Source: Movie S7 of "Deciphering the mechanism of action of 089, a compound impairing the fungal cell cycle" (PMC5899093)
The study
The authors investigate how 089, a small bicyclic molecule, acts on fungi, using genetic and expression profiling in the yeast Saccharomyces cerevisiae and growth, imaging and RNA-sequencing tests in pathogenic fungi, including the mould Aspergillus fumigatus.

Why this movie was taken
It is one of four independent replicates of the solvent control (DMSO, no 089; Movies S5-S8), to be compared with four movies of 089-treated cells (S1-S4). A. fumigatus strain A1160 expresses GFP-labelled histone 1 (H1-sGFP), so nuclei are green; the grey image, apparently transmitted light, shows the cells. Conidia (spores) were grown in Sabouraud medium for 6 h at 37 °C, then DMSO was added. Single panel, 10 frames. Timing is uncertain: the movie legend and methods say one image per hour over 6 h, but the main text says every 10 min, starting 90 min after treatment. No clock or scale bar is visible.

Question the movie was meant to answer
What happens to cell shape and size, and to the number and position of nuclei, over time in germinated conidia given only the solvent?

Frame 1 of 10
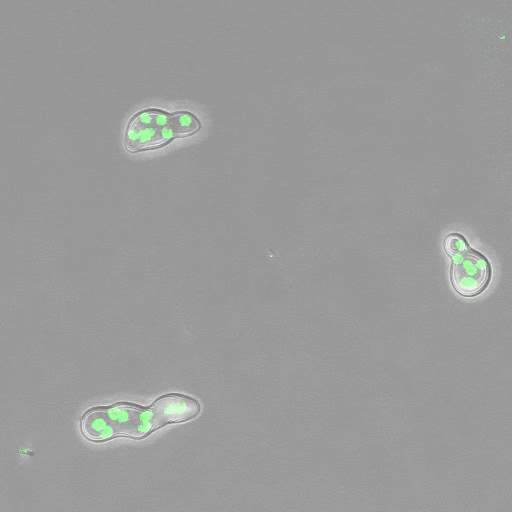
These are three young germlings of *Aspergillus fumigatus*, each a swollen conidium that has begun pushing out a germ tube. From other work, a dormant conidium usually holds one nucleus (PMC7825634). On germination it takes up water, swells evenly, then polarises: actin and microtubules direct secretory vesicles to one site, where new membrane and wall extend a tube. Nuclei divide in shared cytoplasm without a cell division each time, and in the related *A. nidulans* the microtubule motor dynein is needed to move them out of the spore body into the tube (PMC6065395). H1-sGFP marks chromatin, so it reports nuclear number and position, but not growth itself.

All three cells are already multinucleate, with roughly six to eight nuclei each where clumps can be separated. If each began with one, that implies about three rounds of mitosis since dormancy, because two rounds would give only four. Growth is newly polarised: one cell has only a small round outgrowth, another a short tapered tube, and the third an elongated body with a larger lobe. Nuclei lie mostly in the bodies, but each outgrowth already contains signal, and one nucleus sits at the neck of the smallest. No septum is evident.

With solvent alone, the test is whether tubes keep elongating while nuclei multiply and spread along them, the baseline for judging 089.

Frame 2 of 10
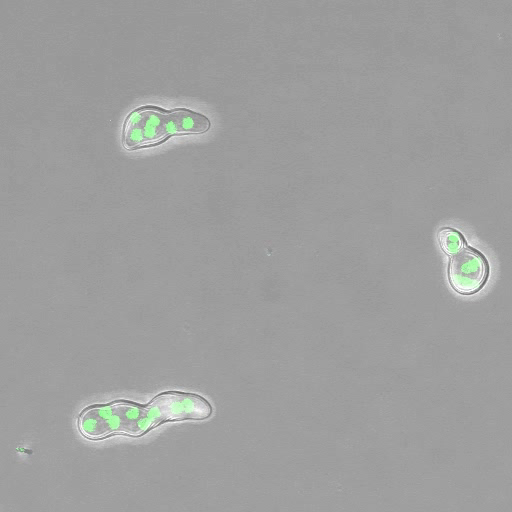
The germlings are extending at their tips while the old spore bodies keep their size, as expected if vesicles carrying membrane and wall-building enzymes are delivered mainly to the apex. The two longer cells gain roughly a tenth to a sixth in length, almost all at the tube end, and the smallest outgrowth lengthens into an oval.

Nuclei shift without clearly multiplying: the elongated cell still has about eight, and the upper one six to eight, the exact number hidden by clumping. In the upper cell, a nucleus from the edge of the body now sits in the neck. In the smallest, the neck is empty and the outgrowth holds two nuclei, so the neck nucleus probably moved in, although an unseen division inside the outgrowth could give the same picture. Pairs in the elongated body have also separated, consistent with microtubule-based repositioning.

This much growth with so little nuclear change suits a ten-minute interval better than an hourly one, though that is a guess.

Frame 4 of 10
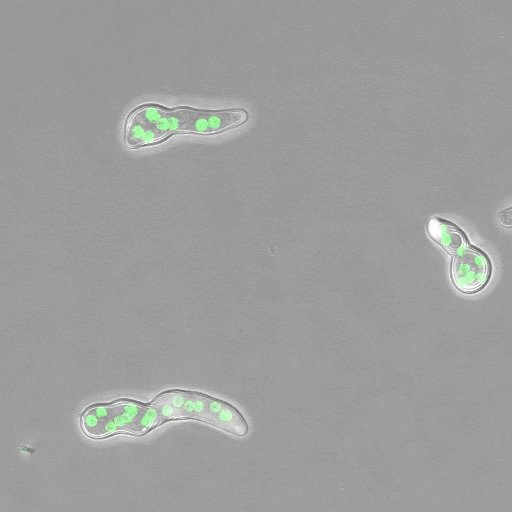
The elongated germling has gone through a wave of mitosis while its tip kept extending. In the frame before this one it still held about eight nuclei, but they had become small and compact, their combined area down by about a quarter, as expected if chromatin condenses before division. It now has roughly fourteen to sixteen, so nearly all its nuclei divided within one interval, probably because they share cytoplasmic cell-cycle regulators. Transport came first: a third nucleus had entered the tube through the neck before the division, and doubling of those three can account for the six that now lie there in a loose file.

The upper cell is about 40% longer but still has only seven or eight nuclei, so growth and division need not advance together, and each germling seems to keep its own cycle. In the smallest, overlapping chromatin resolves into about seven or eight nuclei, no clear increase. The clear ring in its outgrowth is probably an optical effect of a tube curving up out of focus rather than a vacuole, because nuclei lay within the same outline just before.

In all three, nuclei follow the tip but leave the apex clear, the region where wall-building vesicles would be expected to gather. A fourth hypha is just entering the field.

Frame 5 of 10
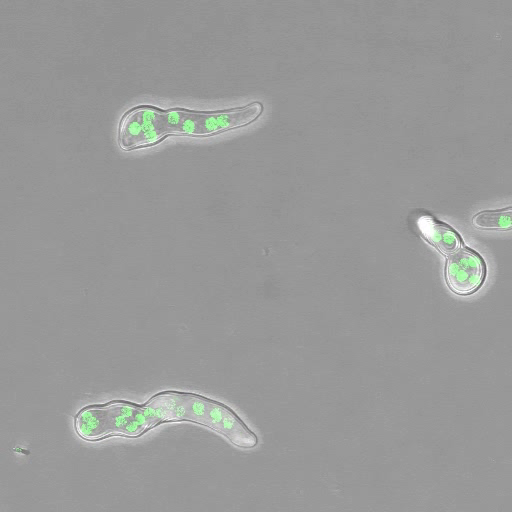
The germlings are now mainly in tip extension and nuclear redistribution, with no new wave of mitosis evident. The upper cell lengthens by about a sixth and the elongated one by about a tenth, nearly all at the apex. In the upper cell, tube nuclei rise from two to four and the body keeps about four. Two nuclei therefore probably passed through the neck; the total now resolves as eight, and overlap in the body could have hidden one before. In the elongated germling the total stays near fifteen. Some of its nuclei bunch at the rear while the leading ones lag slightly behind the advancing tip, so spacing is still being adjusted, probably by microtubule motors.

The smallest germling shows about seven nuclei, no more than it had at the start, so it has not divided. Its tip is rising further out of focus, so its true length is hidden. The fourth hypha extends well into view, its visible nucleus well behind the apex.

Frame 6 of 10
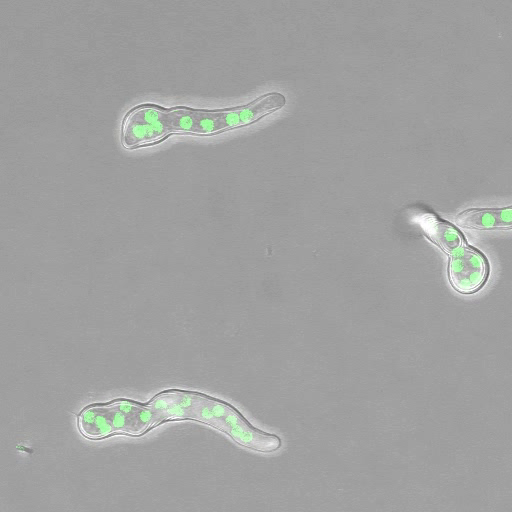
The nuclei nearest the tip now advance in step with growth, while total numbers hold at about eight in the upper germling and fourteen to fifteen in the elongated one. The upper cell lengthens by about an eighth and the elongated one by about a tenth, both at the apex, and their leading nuclei, like that of the fourth hypha, keep an almost unchanged distance behind it. In the elongated germling this ends the slight lag noted earlier.

In the upper cell, nuclei nearer the neck move less than those ahead, so the file stretches, probably because motors on microtubules pull each nucleus to a different extent; cytoplasmic flow could contribute. In the elongated cell, the rear cluster has loosened and the body holds about six nuclei, with eight or nine in the tube, suggesting that at least one or two passed forward through the neck.

In the smallest, a nucleus occupies the neck, probably entering from the body, although return from the outgrowth is possible. Its out-of-focus tip could hide another.

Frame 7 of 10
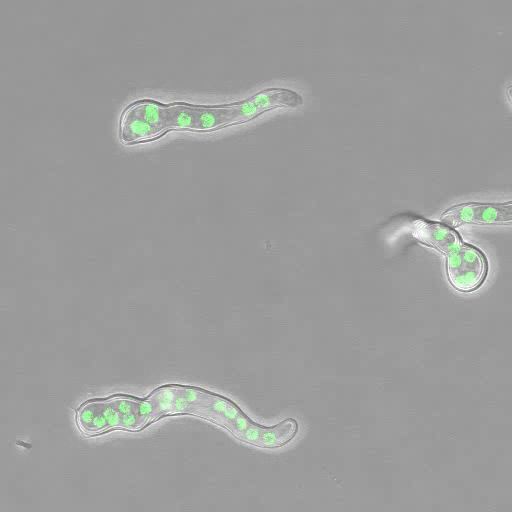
The germlings keep extending at their tips without a new mitotic wave, and the front nuclei are drawing away from those behind. In the upper germling, the two leading nuclei advance about as far as the tip while the two nearer the neck hardly move, opening a gap mid-tube. This suggests that forward transport, probably by microtubule motors, acts most strongly near the growing end; flow moving everything equally fits poorly.

In the elongated germling, the bunched leading nuclei have spread into an evenly spaced file of five, keeping their distance from the apex. Its tip has turned sharply, probably because vesicle delivery shifted to one side of the apex. Totals remain about eight and fifteen.

The smallest germling's neck nucleus has stayed put, so passage through the neck can stall. Its own tube is still growing, because a blurred, unfocused extension now reaches well beyond the sharp part of the outgrowth. The fourth hypha now meets or overlaps this outgrowth. Its visible apex has advanced less than before, but part of it may already be hidden by the crossing, so contact need not have slowed it. No fusion is evident.

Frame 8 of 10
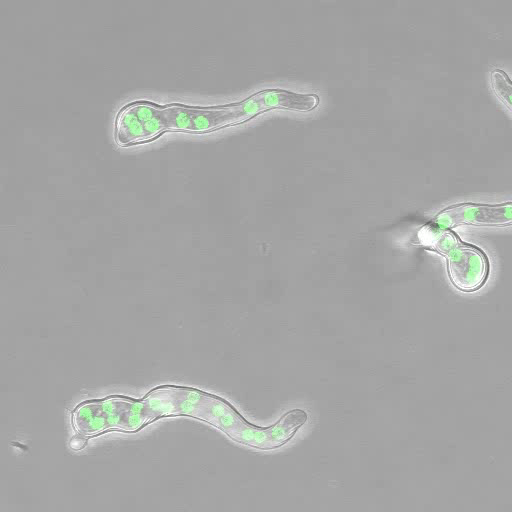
Forward nuclear traffic continues without mitosis, but neighbouring nuclei in one tube do not move together. The upper germling grows by about a tenth and its leading nucleus advances, while the two nearer the neck draw slightly together, one of them slipping back. This argues against uniform flow and fits motors pulling each nucleus separately. Its body clumps now resolve into four nuclei, confirming eight. The elongated germling, still near fifteen, shows a similar split: its front three nuclei draw away from the two behind.

The elongated germling also appears to be opening a second growth site. A small nucleus-free sphere has appeared at the rear of its body, joined to it by a narrow neck, so it is probably a new germ tube emerging rather than an attached particle. In the same interval the original tip advances only a little more than half as far as before.

In the smallest germling, the file probably stepped forward, with the neck nucleus entering the outgrowth and a body nucleus taking its place, so the stall was temporary. The fourth hypha is crossing the outgrowth, not stopping at it: a sharp apex now shows on the far side, in line with the hypha, and its nuclei have advanced to the overlap.

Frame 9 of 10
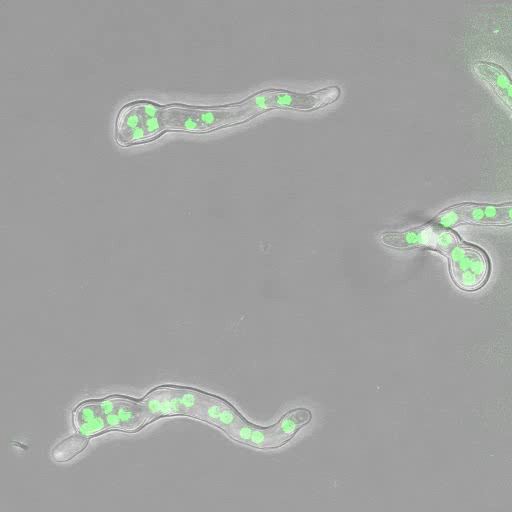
The elongated germling is now growing at two sites. The small sphere at its rear has become a short tube joined to the body by a neck, a second germ tube at the end opposite the first. The original tip advances much less than the new one, and its leading nucleus closes up behind it, perhaps because the two tips share one vesicle supply. The new tube has no nuclei yet, so polarised growth precedes nuclear entry. Nuclei at the front of the body have shifted rearward and several cluster near the new tube's base, possibly drawn by reorganised microtubules. The total stays near fifteen.

The upper germling grows by about a tenth and still holds eight nuclei, but these look smaller and more angular, their combined area down by nearly a fifth. This may be chromatin condensing before mitosis, as the elongated germling's nuclei compacted just before they divided, though focus could contribute.

The fourth hypha now extends well past the overlap, with a nucleus behind its tip. Its walls run on across the smallest germling's outgrowth, so it has crossed its neighbour without stopping. The smallest germling's own tip remains out of focus.

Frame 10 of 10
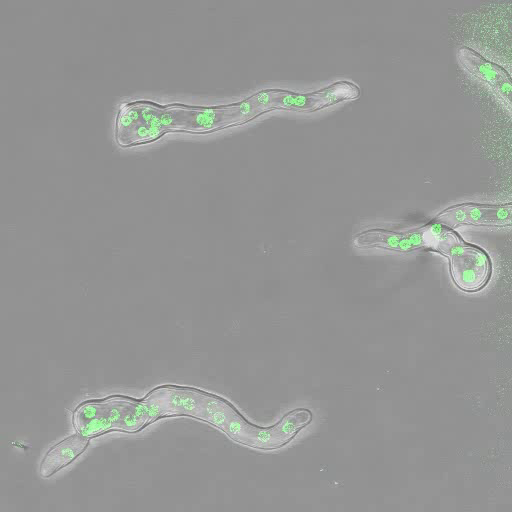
The upper germling has passed through a nearly synchronous mitosis, supporting the earlier reading of condensing chromatin. Its eight nuclei are now roughly fifteen or sixteen, doubling in body and tube alike, while the tip extends by slightly less than another tenth. The elongated germling divided several frames earlier and still has about fifteen, so nuclei are coordinated within a shared cytoplasm but not between germlings.

In the elongated germling, the original tip has all but stopped advancing while the second tube lengthens by about half and receives its first nucleus, probably from the cluster at its base. Growth resources have apparently shifted toward the new site.

The fourth hypha keeps growing past the overlap and its nuclei follow, about three now lying beyond the crossing, with no sign that they have divided. The smallest germling's body shows fewer nuclei than before. Some may have moved along its own tube, whose tip is still out of focus, so its final count is uncertain.

With solvent alone, then, polarised growth, mitosis and nuclear spreading all continue. The speckled nuclei accompany weaker signal everywhere, so they need not mean altered chromatin.

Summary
Germlings of *A. fumigatus* grow by adding membrane and wall at the tip while nuclei divide and travel in shared cytoplasm. In solvent, growth continued throughout. The upper germling lengthened about threefold, its tip adding about a quarter of its starting length per frame from frame 3 onward, and it grew almost as fast while its nuclei divided. The elongated one about doubled along its original axis. Their old spore bodies changed little. The elongated germling's eight nuclei compacted in frame 3 and were fourteen to sixteen in frame 4, then stayed near fifteen. The upper one held about eight until frame 9, when they too looked compact, and had fifteen or sixteen by frame 10. Between divisions, nuclei moved through the neck and spread along the tube behind a nucleus-free apex, probably by microtubule motors. From frame 8 the elongated germling grew a second tube. Its original tip slowed in that same interval and had nearly stopped by frame 10. A fourth hypha met the smallest germling and grew on across it.

On the ten-minute schedule, frame 1 is 90 min after DMSO and frame 10 is 180 min. Hourly imaging over 6 h would not give ten frames, and the observed growth would be unusually slow, so ten minutes seems likelier.

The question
Given only solvent, germinated conidia become longer tubes while their bodies keep roughly the same size. Nuclei roughly double in discrete rounds and redistribute from the body into the tube. Frames 1, 4, 6, 8 and 10 show elongation and spreading; frames 3 to 4 and 9 to 10 bracket the two clear divisions. The movie answers clearly for two germlings. It answers only partly for the smallest, whose tip leaves focus and is crossed by another hypha, so its length and final count are uncertain; it shows no clear division. Rates per hour cannot be fixed. Two sister controls (S5 and S8) also show long multinucleate tubes and new tubes, so this cell behaviour is typical of the control. In one treated replicate (S1) the cells scarcely change outline and no discrete nuclei are obvious. That contrast, not this movie alone, bears on 089, and without untreated cells nothing here shows that DMSO is harmless.

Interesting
1. Nuclei within a germling divide almost together, each wave fitting inside one interval, but germlings divide several frames apart. This could reflect cell-cycle regulators shared through one cytoplasm; in the related *A. nidulans*, division is described as parasynchronous (PMC6095493). I am fairly confident of the pattern, but with only two clear divisions. Faster imaging with a tubulin or cyclin marker would show whether mitosis is simultaneous or travels as a wave.

2. The original tip of the elongated germling slows as its second tube emerges and nearly stops as that tube grows, and the tube starts without nuclei. Tips may compete for vesicles, or the first may have stalled independently. Competition is not always so strong: in S8 one germling extends tubes at both ends at once, though in S5 a short tube stays put while others grow. The growth switch is clear; its cause is a guess. Labelled vesicles and polarity proteins, or local ablation of one tip, could separate these.

3. Neighbouring nuclei in one tube move different distances, and some move backward: slightly in the upper tube (frames 7 to 8), and by about a nuclear diameter in the elongated body as the second tube grows (frames 8 to 9). This suggests individual motor pulling rather than uniform flow; I am moderately confident. Dynein mutants, brief microtubule disruption and tracer particles for flow would test it.

